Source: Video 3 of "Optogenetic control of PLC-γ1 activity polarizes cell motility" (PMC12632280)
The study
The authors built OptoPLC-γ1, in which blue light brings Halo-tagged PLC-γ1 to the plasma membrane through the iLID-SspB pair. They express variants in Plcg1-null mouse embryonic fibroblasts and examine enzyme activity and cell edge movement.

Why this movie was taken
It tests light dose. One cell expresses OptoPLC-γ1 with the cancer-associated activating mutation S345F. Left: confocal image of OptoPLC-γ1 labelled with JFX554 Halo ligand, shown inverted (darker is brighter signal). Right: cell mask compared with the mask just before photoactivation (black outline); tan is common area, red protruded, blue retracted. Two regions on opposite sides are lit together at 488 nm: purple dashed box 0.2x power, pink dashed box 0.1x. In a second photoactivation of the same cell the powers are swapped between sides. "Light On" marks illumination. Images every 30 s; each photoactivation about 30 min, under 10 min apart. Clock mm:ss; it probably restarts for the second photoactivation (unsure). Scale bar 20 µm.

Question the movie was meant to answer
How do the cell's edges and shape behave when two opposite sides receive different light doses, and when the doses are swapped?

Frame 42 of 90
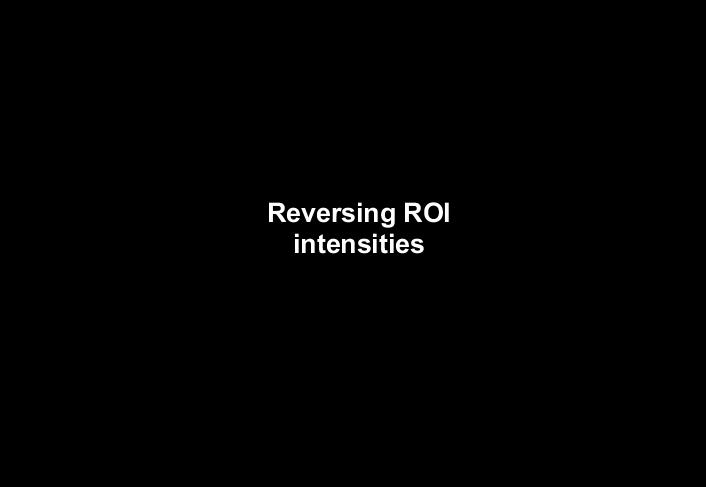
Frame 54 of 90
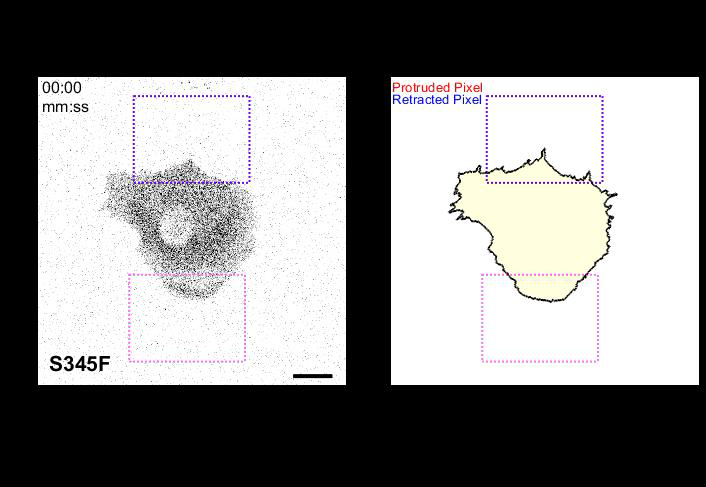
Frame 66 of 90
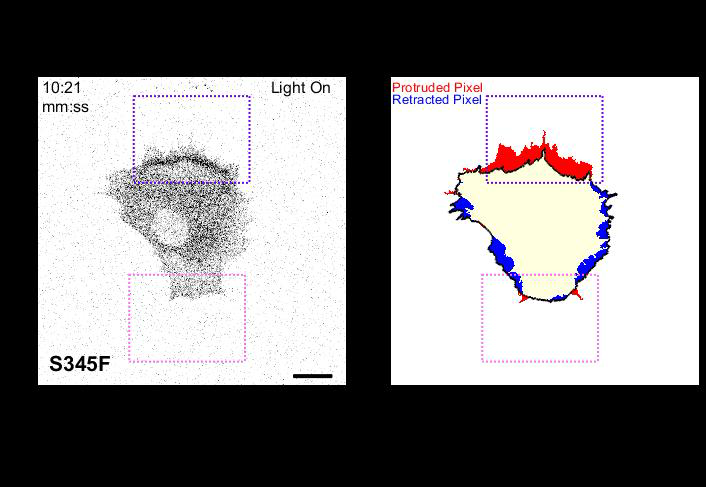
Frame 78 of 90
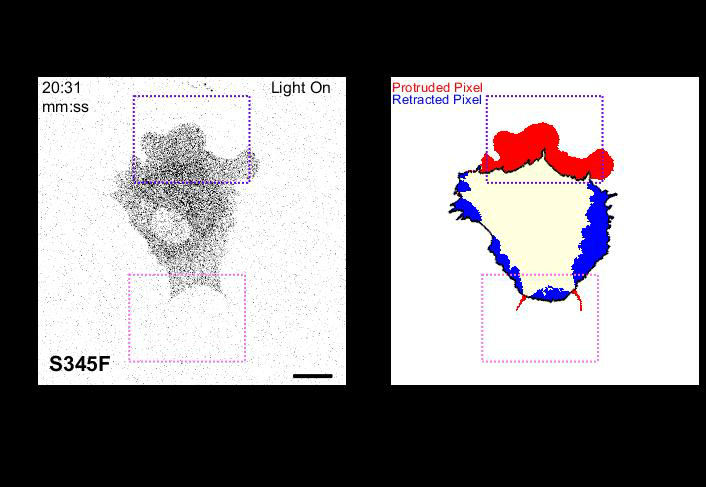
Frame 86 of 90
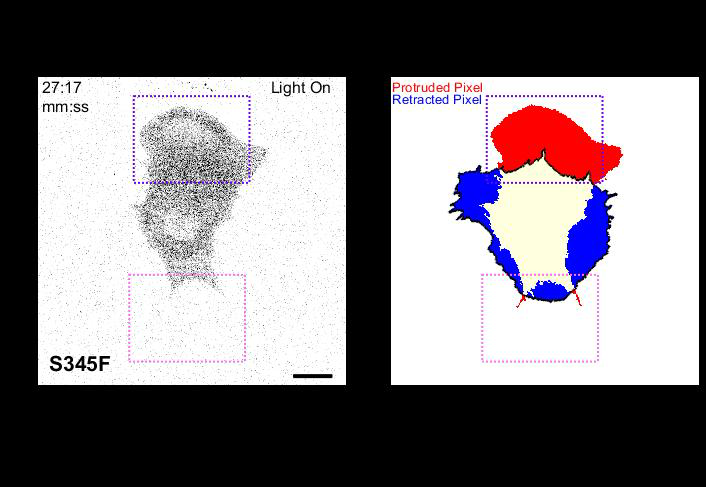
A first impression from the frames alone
OptoPLC-γ1 gathers in a narrow arc behind the margin, not evenly across the lit membrane. Seen: from about 7 minutes the signal forms a dense curved band with a paler zone behind it and spiky margin ahead. The band spans the front by 10 minutes and breaks up by about 13-14 minutes. A weaker rim returns at about 24-28 minutes. The first stimulation shows no comparable band at the same nominal power. Known: uniform light on uniformly distributed membrane iLID should recruit fairly evenly. Inference: the band may be folded ruffling membrane, a transverse actin arc or dorsal-ruffle-like wave that traps enzyme, or a zone where PLC-γ1's own domains add retention. If enzyme concentrates itself, DAG production would be much more focal than the light.

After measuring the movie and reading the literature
Bright enzyme arc is probably a membrane ruffle
In one stimulation of one cell, a bright arc of the light-recruited enzyme forms just behind the lit edge and breaks up within minutes, most likely as a folded membrane ruffle; no membrane marker was imaged, so whether the enzyme also concentrates itself there is untested.

The test that would settle the cause, an enzyme-to-membrane ratio, cannot be run: the movie has one fluorescence channel in one plane. What follows separates what is seen from what is inferred.

Seen: one arc, in 1 of 2 activations of 1 cell. In the second activation the more strongly lit edge pushes out a bulge, and at 06:07 (frame 61) a dense cap forms near its tip. Over four minutes it widens into a band across the front, reaching 1.8 times the cytoplasm signal over a zone of about 0.9; about a tenth of that ratio comes from dimming of the cytoplasm. There is no ridge before light and none in the first activation at the same nominal dose. The centre moves back in 2 of 6 sampled columns while the flanks move forward or stay, so the band straightens. It then doubles, breaks into patches, and a new cap appears on the next bulge.

Inferred, about 75%: a peripheral ruffle whose folded membrane puts more enzyme in each pixel. Linear ruffles fold backward at the leading edge, and local Rac1 activation gives flat extension followed by ruffling. In the first activation the edge spread as smooth lobes, so light alone does not make the band. Bright bands also occur in unlit regions of three other cells: wild type before light, measured, and S345F before light and lipase-dead enzyme outside its box, by eye. This cell has a crescent at the bottom edge during Light Off.

Against this reading: none of 7 other S345F cells in the other movies showed so clean an arc, though panels were small. The dark crescent of this cell is weaker than the arc (0.85 against 1.83 of cytoplasm) and may include enzyme left from earlier light. The wild-type band lies on a retracting edge and may be thickness without ruffling. A transverse actin arc would also straighten.

Extra retention of active enzyme stays open at 10-15%. The paper shows active S345F leaving the membrane more slowly than lipase-dead or Halo-only protein, but over the whole box, not an arc.

The paper reports that recruitment of active mutants causes ruffling and prints this cell's dense front and late rim in Fig. 3D, without describing the arc. Light-activated Rac1 is already known to appear enriched in the ruffles it induces. The observation is sound; focal lipid production is not shown, and the likely biology is ordinary.

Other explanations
1) Active enzyme is held extra strongly in the ruffle: about 15%. For: the paper finds S345F leaves the membrane more slowly (about 0.003/s) than S345F/H335A (about 0.007/s) or OptoHalo (about 0.015/s), following lipase activity; the lit arc exceeds the dark crescent of the same cell. Against: measured over the box, not an arc; unlit bright bands in 1 WT and 1 lipase-dead cell; no arc in the first activation. Not exclusive with a fold.
2) Transverse actin arc, or dorsal-ruffle wave on the upper surface, instead of a peripheral fold: about 20%, overlapping the ruffle account. For: the band straightens (centre back, flanks forward) and has a paler zone behind. Against: it starts at the margin and never closes into a ring. Untested without F-actin.
3) Uneven 488 nm light or box border: under 2%. The arc crosses the box interior, curves and moves; the box is fixed.
4) Focus, display or duplicated-frame artefact: about 2%. Cytoplasm dims about 10%, far too little to make a local ridge; frames are unique.
5) Dye or expression clumps: under 2%; the band is continuous, moving and transient.

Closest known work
Nearest opened: PMC8042924: photoactivated Rac1, membrane-bound, is "enriched in the ruffles" after light and its signal is used to find them; folds collapse into very bright compact structures. Same: an optogenetic protein marks light-induced ruffles. Differs: Rac1, light-sheet volumes, dorsal ruffles.
PMC12632280 (source, opened): same cell; reports ruffling and slower loss of active enzyme; does not describe this arc.
PMC4029798 (opened): local Rac1 activation gives flat extension, then peripheral ruffling. Differs: Rac1.
PMC11507850 (opened): review; linear ruffles fold backward at the leading edge, centripetal movement; PLCγ1 upstream of ruffling after EGF.
PMC9232102 (abstract only): PLCγ1 binds membranes once autoinhibition is disrupted.
PMC13225428 (journal version): not available.
Left as new: only that this construct marks one such arc in one cell.

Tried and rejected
The sector-wise edge measure across media-1 and media-6 was usable only for the WT dark crescent; in other cells the ring includes perinuclear or thick cell-body signal, text or box lines, and the media-6 output was cut off, so the H335A and unlit S345F bands rest on the eye alone. The arc-position search is unreliable from about frame 69. Calibrated protein amounts could not be recovered. I first described the band as drifting rearward and gave 85%; rechecking all six columns and the 0 of 7 other S345F cells lowered this to 75%. No calls remained for further tests.

